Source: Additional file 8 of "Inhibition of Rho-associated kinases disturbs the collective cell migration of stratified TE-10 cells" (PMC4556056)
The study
The authors grow TE-10 cells, a line from a human esophageal squamous cell carcinoma, at high density in a silicone stencil on glass so that they form a multilayered (stratified) sheet. They scrape away about half of the sheet with a slide glass, remove the stencil and film the remaining sheet, testing what the kinases ROCK1 and ROCK2 and the GTPase RhoA do by using inhibitors or siRNA.

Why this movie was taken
It is the negative control of the siRNA experiments; the cells received a non-silencing siRNA. Single panel, phase contrast, no fluorescent marker shown (a separate movie shows nuclei with H2B-GFP). At the start the cell sheet is at the bottom and the cell-free glass at the top. Time-lapse began 24 h after wounding and ran for 48 h; the paper gives an interval of 15 or 30 min, and the number of distinct frames (about 97) suggests 30 min. No clock or scale bar is visible in the two frames checked.

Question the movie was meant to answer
How do the edge of the sheet and the cells behind it behave over this period when no target gene is silenced?

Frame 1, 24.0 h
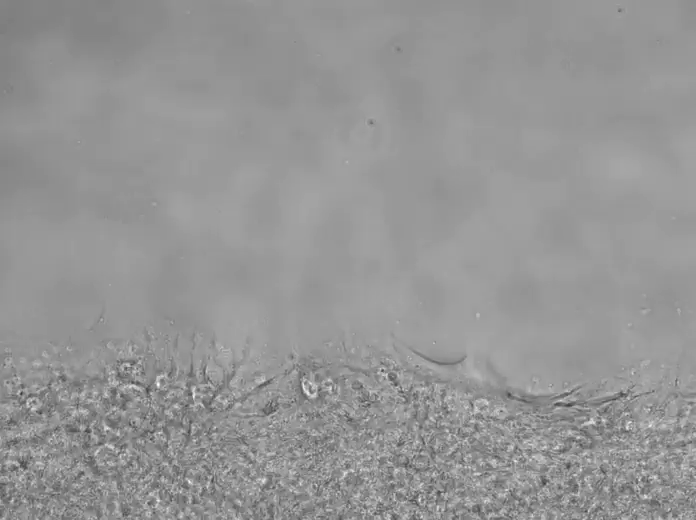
The cells here are TE-10 squamous carcinoma cells stacked into a multilayered sheet, held to one another by cell-cell junctions and, in the lowest layer, to the glass by matrix adhesions. In epithelia generally, a wound gives edge cells free space, and Rac-driven actin protrusion pulls them forward. RhoA, acting through ROCK1 and ROCK2, raises myosin II activity, which retracts cell rears, tenses the edge and transmits force to cells behind. The non-silencing siRNA should leave these proteins at normal levels, so this movie gives the baseline for the knockdowns: whether the edge advances, holds or retracts, and whether the rear cells move with it.

At 24 h after wounding, the sheet is still dense, its overlapping cells scattering light into a granular texture without clear outlines, and the glass ahead is essentially empty, so no cells have visibly dispersed far from the margin. The edge is uneven. In some stretches, thin processes point toward the glass, probably protrusions or retraction fibres. Elsewhere, elongated cells lie along shallow concave arcs, a shape that suggests tension along the margin, perhaps from actomyosin, though actin is not labelled. Bright, rounded cells near the edge could be dividing, dying or loosely attached. One frame cannot show which way the edge is moving.

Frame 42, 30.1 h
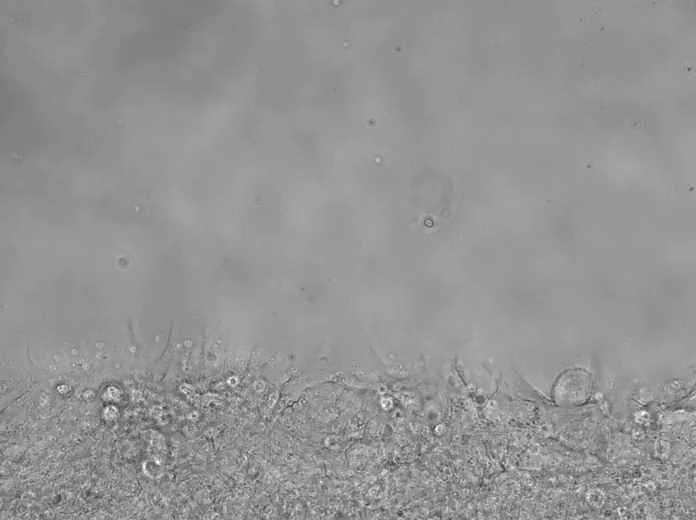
The sheet is already advancing over the glass as connected tissue, without having closed it. Until about 26.5 h the whole field shifts, and debris lying on the glass shifts with it, which is movement of the dish rather than recoil of the tissue. Measured against that debris, nuclei at the margin, seen by H2B-GFP in the companion recording of this field, gain roughly a third of a nuclear length per hour from the outset, and cells farther back follow more slowly. Front adhesion and protrusion with junctional coupling and rear crawling would produce this gradient. Faster edge cells and slower inner ones also occur in spreading MDCK sheets (PMC7591531).

Fine processes reach over the glass, and the faster front leaves a flatter border ahead of the granular multilayer where individual cells are visible, probably by spreading and thinning.

Several rounded cells last for hours, making ordinary mitosis unlikely for those; they are more probably dying or loosely attached. A large pale sphere appears at the edge by 30.1 h. Its chromatin is already condensed and irregular, so this is mitotic rounding rather than simple swelling.

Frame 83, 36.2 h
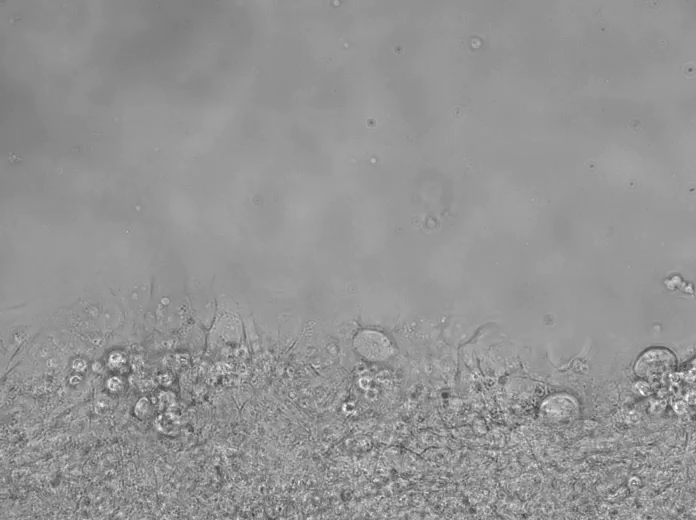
The sheet advances over the glass fairly steadily, and cells behind the edge are carried along, probably by junctional coupling combined with their own crawling: the marked rounded pair moves forward with the margin while debris on the glass stays put. The granular multilayer moves forward less than the front, widening the flatter border, as expected if basal cells spread onto the glass under the protrusive edge. Cells remain attached to the sheet rather than scattering.

Two edge cells divide abnormally. The large edge sphere gathers its chromatin, seen in the companion H2B-GFP recording, into a Y-shaped plate by 30.7 h; by 31.1 h it is three bodies, each with a chromatin mass, which flatten within half an hour. On the leading flank a giant, apparently multinucleate cell rounds up by 32.6 h, forms another Y-shaped plate and becomes four bodies by 34.3 h. At 34.7 h one smooth rim again encloses them, suggesting that the daughters fuse or never fully separate. Polyploid cancer cells commonly divide this way (PMC6721694). A third sphere bulges behind the edge from about 33 h and persists without a clear chromatin figure, more like a swollen cell or fluid-filled dome.

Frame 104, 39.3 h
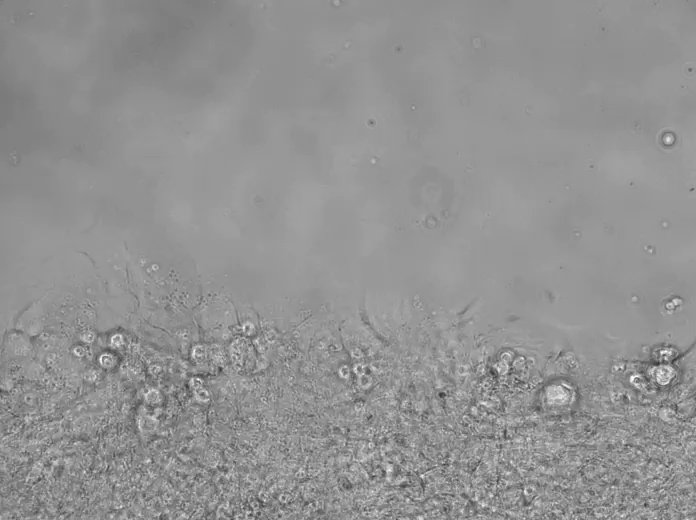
The sheet keeps advancing as connected tissue, but unevenly. One flank extends its thin front and processes clearly farther over the glass and the middle follows by less, while the stretch near the loose rounded cells gains little. The marked rounded cells behind the leading flank again travel forward while debris on the glass stays put, and the granular multilayer lags. This supports basal spreading with coupled rear cells; local differences in adhesion or tension could explain the uneven front.

Two edge spheres are dividing cells. The one at the leading flank rounds up by about 37 h with its chromatin in a ring or plate; it has two chromatin masses at 38.7 h as it becomes irregular, then flattens. The central one stays round for two to three hours with a similar ring, splits into two unequal bodies by 38.3 h as its chromatin separates, and then spreads. The sphere farther back persists and becomes more compact, which argues against ordinary mitosis there. The large dome among the loose cells collapses, and that cluster thins, probably by shedding.

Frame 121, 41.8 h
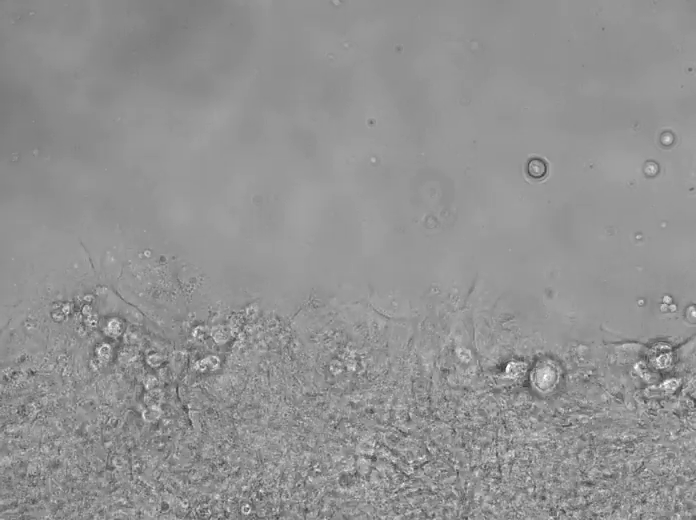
The sheet is still moving forward as connected tissue, and the slower margin begins to move up. Cells behind the edge follow, but not at the front's pace: nuclei six or more nuclear lengths back cover roughly half to two-thirds of the distance of those at the margin. On the leading flank the marked rounded cells move with the front, and the persistent sphere near the slower stretch travels forward too. The lag of the multilayer is therefore a standing gradient, as front traction passing through junctions plus weaker crawling behind would give.

At the slower margin, one of the loose rounded cells has probably been shed. A granular body appears just beyond it by 39.8 h and drifts over the glass, in uneven steps and without a visible lamella, which suggests passive floating rather than single-cell migration; it carries almost no H2B-GFP signal. An elongated cell or process then stretches along this margin by 40.9 h. Nearby, a group of rounded bodies condenses to one bright cell, then an irregular clump, more like death than division. The persistent sphere beside it becomes rounder but shows no cleavage.

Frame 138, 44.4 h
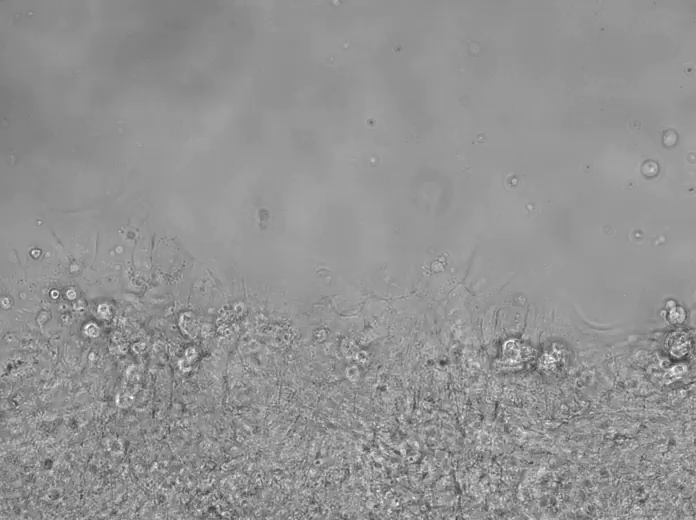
The sheet keeps advancing as connected tissue, and the slower stretch now extends its front too. On the leading flank, fine processes and a thin front reach farther over the glass, the marked rounded cells follow by a smaller distance, and glass particles stay put. At the slower margin, new processes extend ahead of the rounded cells and thin curved borders appear over the glass, probably lamellae. Dark streaks running toward the edge become clearer within the multilayer, perhaps cells aligning with the pull or direction of travel.

In the middle, two cells at or just behind the edge divide: the companion H2B-GFP recording shows their chromatin plates at 41.8 h separating by 42.3 h, with the front pair then spreading.

The persistent sphere rides forward, then collapses between 43.5 and 43.9 h into a smaller, granular body. After some ten hours without cleavage, that abrupt loss of volume favours a dying swollen cell or ruptured fluid dome over mitosis. A nearby cell rounds up by 43.0 h, looks smaller and possibly paired at 43.5 h, then flattens or leaves, so its fate is open.

The body drifting over the glass is gone by 42.3 h, supporting passive floating.

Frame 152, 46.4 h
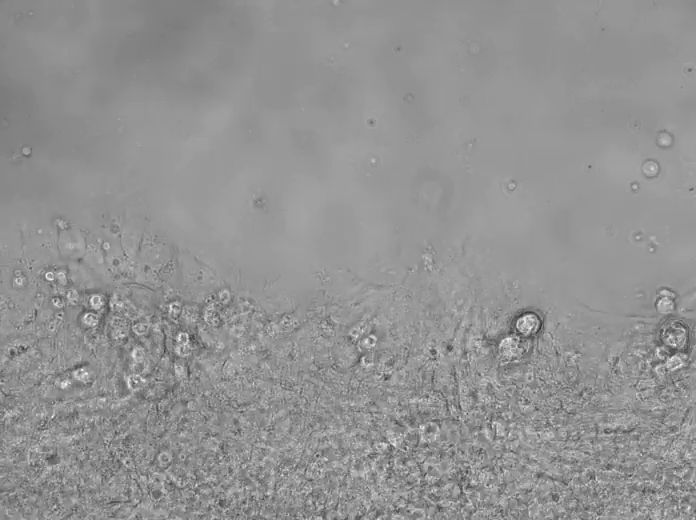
The sheet keeps moving forward as connected tissue, still without closing over the glass. On the leading flank, the marked rounded cells and those behind them advance while a glass particle stays put, again fitting junctional coupling plus crawling by rear cells. In the middle, a thin triangular cell outline shows at 45.4–45.7 h and then fades into a flat border, probably a lamella spreading or retracting. The dark streaks in the multilayer become less distinct, so my alignment reading is weaker; a small focus change could contribute.

At the slower margin, a granular clump moves forward beside its neighbour, compacts into a bright body by 45.4 h, then enlarges into a smooth-rimmed sphere. Swelling or detachment of a dying cell is more likely than mitosis, as no cleavage is visible. A small round body leaves the leading flank and apparently drifts over the glass, suggesting shedding. A bright pair behind that flank, seen only at 46.4 h, could be daughters or blebs.

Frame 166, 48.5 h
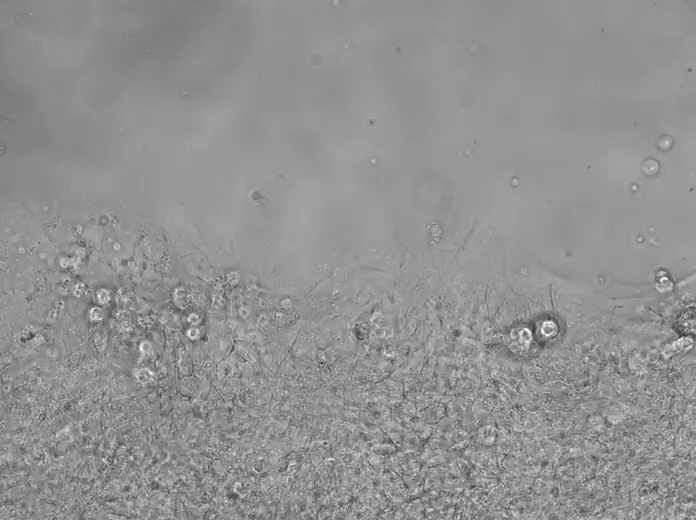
The sheet is still advancing as connected tissue, and the middle and the slower margin now push forward clearly. In the middle, a granular clump at the front travels well ahead while a particle on the glass stays put, and long thin processes reach past it. Behind the leading flank, a rounded pair moves forward about as far as the front, whereas other marked cells move less, so coupling to the rear is uneven.

At the slower margin, a thin concave border spans the glass by 48.2 h, with taut, straight processes beside it. This is probably a spread lamella held under tension between adhesions, plausibly by actomyosin.

The smooth-rimmed sphere there shrinks and shifts mostly sideways around its neighbour while processes extend ahead. It therefore looks loosely attached and a poor marker of sheet movement; shrinkage without cleavage still favours a dying cell. The bright pair behind the leading flank becomes one compact body by 47.2 h, then disappears, leaving respreading or shedding unresolved.

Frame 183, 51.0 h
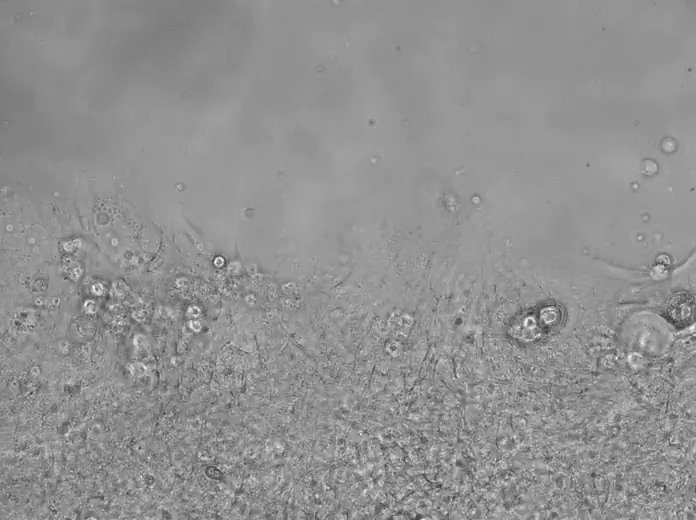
The central front now sends out a leader cell while the rest of the sheet follows more slowly. Its nucleus, followed in the companion H2B-GFP recording of this field, leaves its neighbours from 48.5 h and travels about two and a half nuclear lengths by 51.0 h, roughly five times as fast as the nuclei behind. The middle's granular clump rides ahead of it, so the clump's advance fits a protruding front rather than loose drift. The leader stays ahead of a continuous sheet and does not visibly detach. Near the leading flank, two rounded pairs move forward a little while a forward cell group goes farther; at the slower margin, the concave border also advances as a particle on the glass stays put.

The two rounded cells at the slower margin advance together, mostly before 49.4 h, then nearly stop while changing shape. That makes the smooth-rimmed one a less poor marker than I said.

Beside them, a faint bulge at about 49.4 h becomes a large, smooth-edged dome by 50.2 h. Its thin, pale interior suggests fluid, probably a swollen cell, giant bleb or blister, rather than mitotic rounding. A small bright cell rounds up at the leading flank by 51.0 h; its fate is open.

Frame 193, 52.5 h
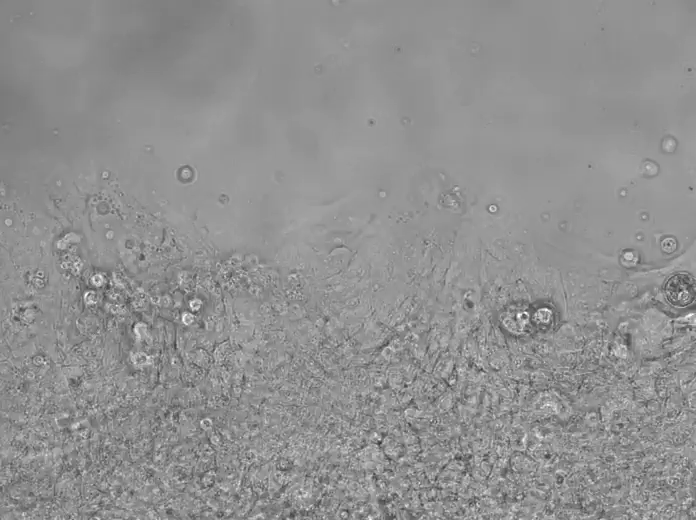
The sheet keeps advancing as connected tissue, and the middle of its front now fills in. Thin curved borders and fine processes, probably lamellae spreading on the glass, appear between the leading flank and the central clump, which barely moves. Behind the leading flank, several rounded groups move forward together by similar amounts while a glass particle stays put, again supporting junctional coupling plus crawling by rear cells.

The small bright cell that had rounded up at this flank is gone by 51.5 h. A round body then appears over the glass and drifts sideways without a lamella, so shedding is likelier than division.

At the slower margin, the large dome is crossed by a bright body by 52.1 h, then flattens into a faint patch by 52.5 h. That rapid collapse fits a ruptured or drained bleb or blister. Its dark, rounded neighbour swells and moves forward. Two stacked round cells at the concave border separate by 51.5 h but do not respread; they are probably loosely attached, though recent daughters remain possible.

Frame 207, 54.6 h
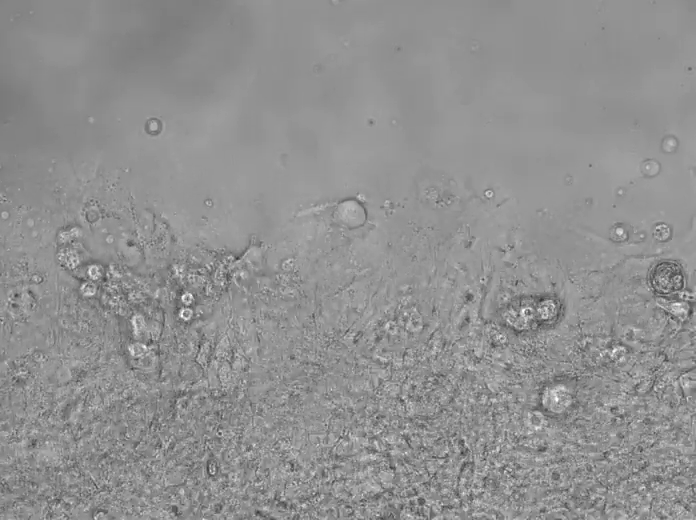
The sheet keeps advancing as connected tissue. Behind the leading flank, the rounded groups again move forward by small, similar amounts while particles on the glass stay put, as coupled crawling would produce. At the slower margin, the two round cells at the concave border move farther, unequally and with some sideways drift, supporting loose attachment.

In the middle, a front cell gives up its spread shape. A thin angular outline at 53.3 h draws into a compact body by 53.6 h, then becomes a smooth sphere by 54.6 h, with a long process still reaching sideways. That process is probably a retraction fibre, left as RhoA–ROCK-driven cortical contraction outpaces adhesion. Mitotic rounding fits this well, but without chromatin or cleavage visible, retraction or early death remains possible.

Within the multilayer, a faint patch rounds into a bright granular sphere by 53.6 h and persists, perhaps a swelling or rounding cell. The central clump flattens, and the round body over the glass keeps drifting without a lamella, supporting shedding.

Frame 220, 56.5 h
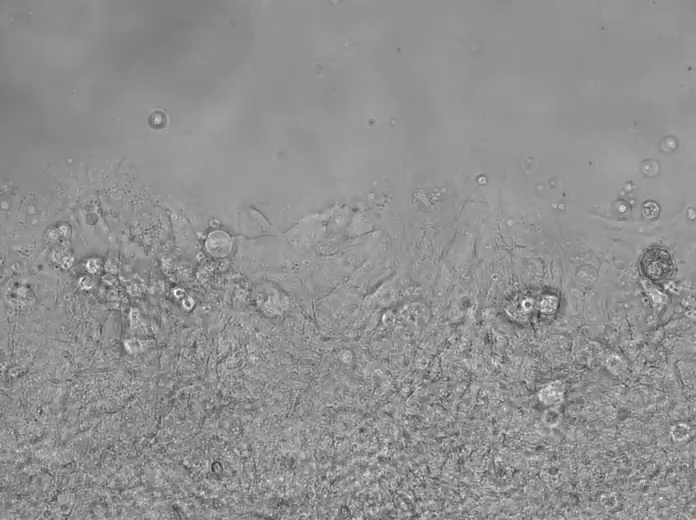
The sheet is still advancing as connected tissue, though the middle and leading flank slow, and its central front has changed from a rounded cell to spread cells. The sphere there shrinks to a compact, sharp-rimmed body by 56.0 h, then is gone by 56.2 h. By 56.5 h, thin angular borders, probably lamellae, cover that area. About two and a half hours of rounding followed by rapid flattening fits mitosis and respreading better than early death, but no cleavage or daughter pair is visible, so shedding with neighbours spreading into the gap remains possible.

Beside the leading flank, a new smooth sphere appears between 55.2 and 56.0 h and persists. It is in mitosis: the companion H2B-GFP recording shows a compact chromatin plate inside it from 55.7 h. The rounded groups behind this flank move forward only slightly while particles on the glass stay put.

At the slower margin, the concave border and its two round cells advance farther than the rounded cells behind, so protrusion probably outpaces rear movement there. The multilayer's granular sphere becomes irregular without dividing, making death or extrusion more likely.

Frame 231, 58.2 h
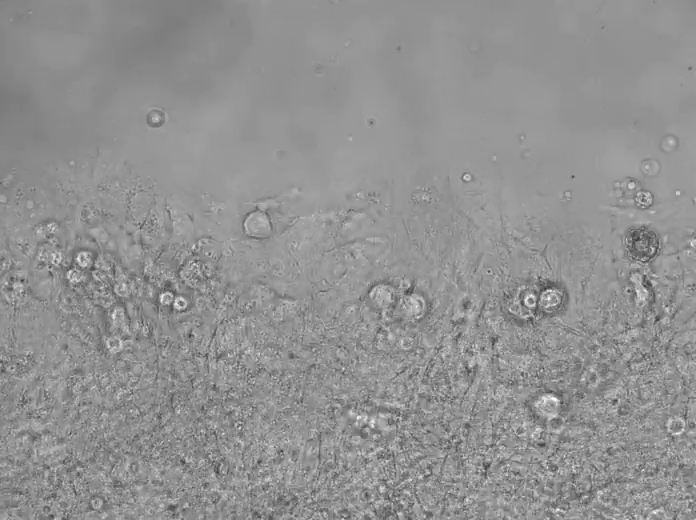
Cells just behind the sheet's edge divide while it keeps moving. The sphere beside the leading flank becomes two stacked bodies by 57.1 h as its chromatin plate, seen by H2B-GFP in the companion recording, separates into two; it flattens by 58.2 h. Behind it, a spread patch rounds with a similar plate at 56.5 h, is a pair by 57.6 h, then also flattens. Such divisions near the margin could supply cells for spreading. In the middle, by contrast, one dome is present at 57.1 h and a second swells beside it by 57.6 h without the first shrinking. These look like two neighbours rounding or swelling separately, not daughters of one cell.

At the central front, an angular, spread cell draws into a teardrop by 57.6 h, processes still attached; mitotic entry or retraction are both possible.

At the slower margin the front nuclei move fastest, and its round cells go forward and sideways. The multilayer's granular sphere slips slightly backward while nuclei around it go forward, so it is probably sliding over them. The leading flank's rounded cells shift forward and sideways by little, while glass particles stay put.

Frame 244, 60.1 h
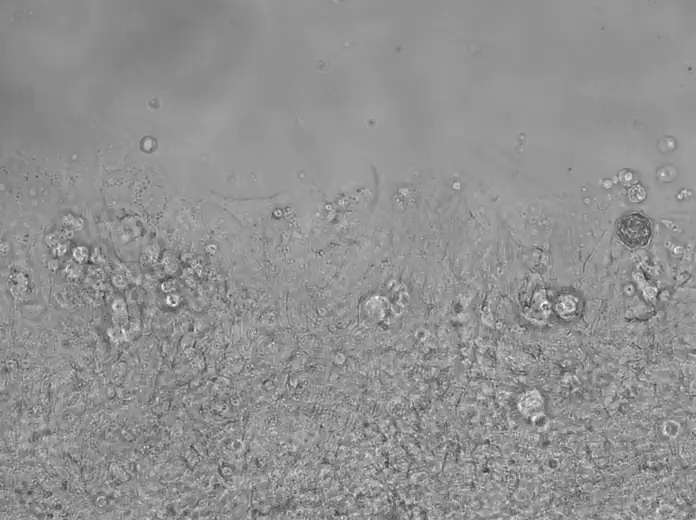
The front cell that had drawn into a teardrop has probably divided, and its progeny now help spread the central edge. It becomes two touching bodies by 58.8 h. Both have flattened by 59.5 h, when a thin, concave-edged border spans the same place, probably a lamella stretched between adhesions; it fades by 60.1 h as a new curved border appears ahead on the glass.

The equal pair in the middle behaves differently. One partner shrinks to a compact bright body by 58.8 h and is lost into a granular cluster, while the other remains a pale sphere. Neither flattens as the front cell's progeny do, so swelling with partial collapse or death still fits best.

Overall advance is small. The leading flank's rounded cells shift only slightly, and the slower margin's large dark cell moves forward and sideways, while a rounded pair behind it slips sideways and slightly back. Loose attachment probably explains that, since nuclei at this depth still creep forward and glass debris stays put. The multilayer's granular sphere also shifts mainly sideways without dividing.

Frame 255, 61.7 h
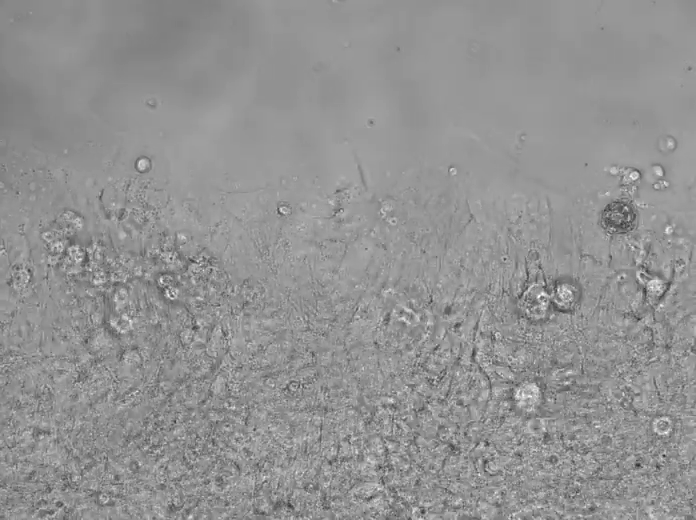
The sheet moves forward again as connected tissue, and the rear cells that had slipped or lagged near the slower margin now follow. The rounded pair there and the multilayer's granular sphere both advance while a glass particle stays put. This renewed coupling fits pull through junctions plus crawling by rear cells. The large dark cell goes farther but also sideways, so it is probably loosely attached. The leading flank's rounded cells shift by less.

From 61.2 h, dark streaks sharpen within the multilayer and straight processes extend toward the glass ahead of the rounded pair. Cells may be aligning with tension or travel, though focus could contribute.

In the middle, the pale sphere shrinks by 60.7 h, then leaves small bodies and an irregular clump, further favouring swelling and death over mitosis. At the slower margin, an elongated body becomes rounder with branching processes still attached, so retraction or mitotic entry is possible. The round body near the leading flank drifts back toward the sheet, supporting passive floating.

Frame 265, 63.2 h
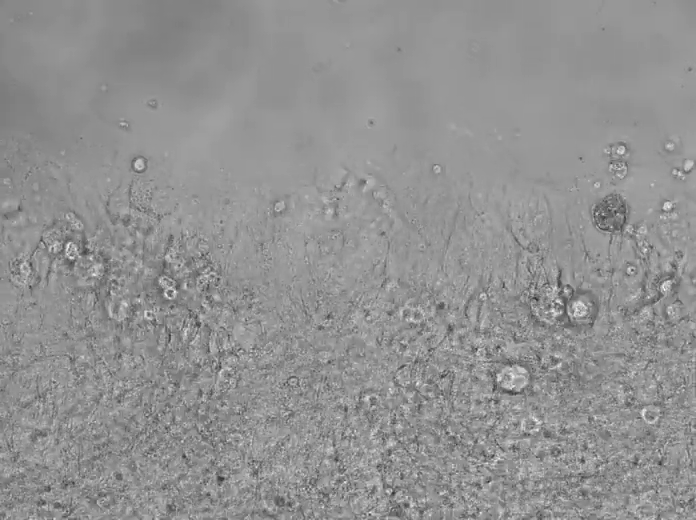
The middle and slower margin keep advancing while the leading flank nearly stops, so the uneven front is evening out. Nuclei behind the slower margin, followed in the companion H2B-GFP recording, still move forward with it, and deep ones on the leading flank barely move. The bodies on top are poorer guides. The rounded pair goes slightly forward until 62.5 h, then slips back past its starting position while a glass particle stays put and the nuclei around it do not retreat, so it is probably rolling on the sheet. The multilayer's granular sphere advances. The large dark cell moves forward, back and forward again, supporting loose attachment.

Straight processes still reach toward the glass here. The cell with branching processes compacts to a small bright body by 62.8 h, then lies elongated along a curved process by 63.2 h. Retraction and partial respreading fit better than mitosis, as no pair forms.

The central front advances modestly: granular bodies move forward into an arc, and the long dark process ahead disappears, perhaps through retraction or spreading. The multilayer's sphere becomes irregular, then smooth and oval again without dividing, making my death reading less secure.

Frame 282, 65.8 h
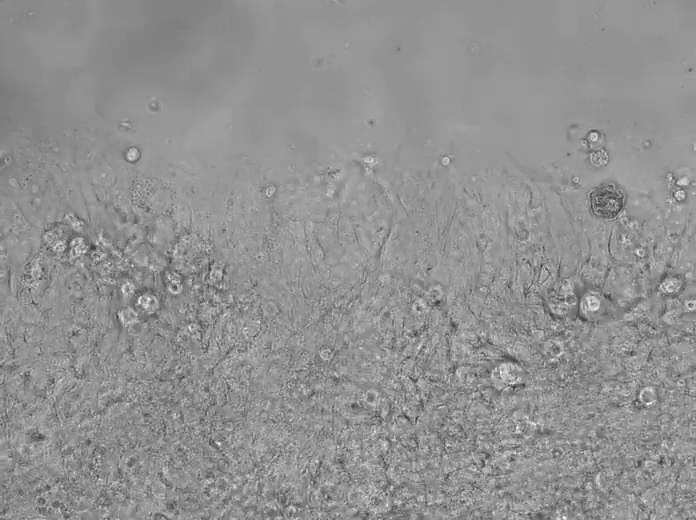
The front is still spreading, while the deep multilayer almost stops. Nuclei in the companion H2B-GFP recording keep advancing at the central front but slow steeply with depth, to near zero far behind the leading flank and the slower margin. A ring-shaped cell far behind the slower margin and a rounded group behind the middle move forward much farther than those nuclei, so they are probably sliding over the layer rather than showing deep coupling; the granular sphere barely shifts. Dark streaks sharpen and fan out beside that sphere, perhaps neighbouring cells stretched by tension, though focus could contribute.

At the slower margin, the rounded pair pivots as its bright member slips back until 64.4 h, then recovers forward by 65.8 h. Such reversible rolling favours loose attachment over sheet recoil. By 64.9 h, the bright elongated cell's process forms a long concave arc to this pair, probably under actomyosin tension between adhesions.

In the middle, the front's granular arc becomes a tent-like border with a forward apex by 64.9 h, fitting a lamella held at a point adhesion. Behind the leading flank, a compact bright cell is replaced by two round bodies at 65.3 h and three at 65.8 h, so blebbing or fragmentation competes with division.

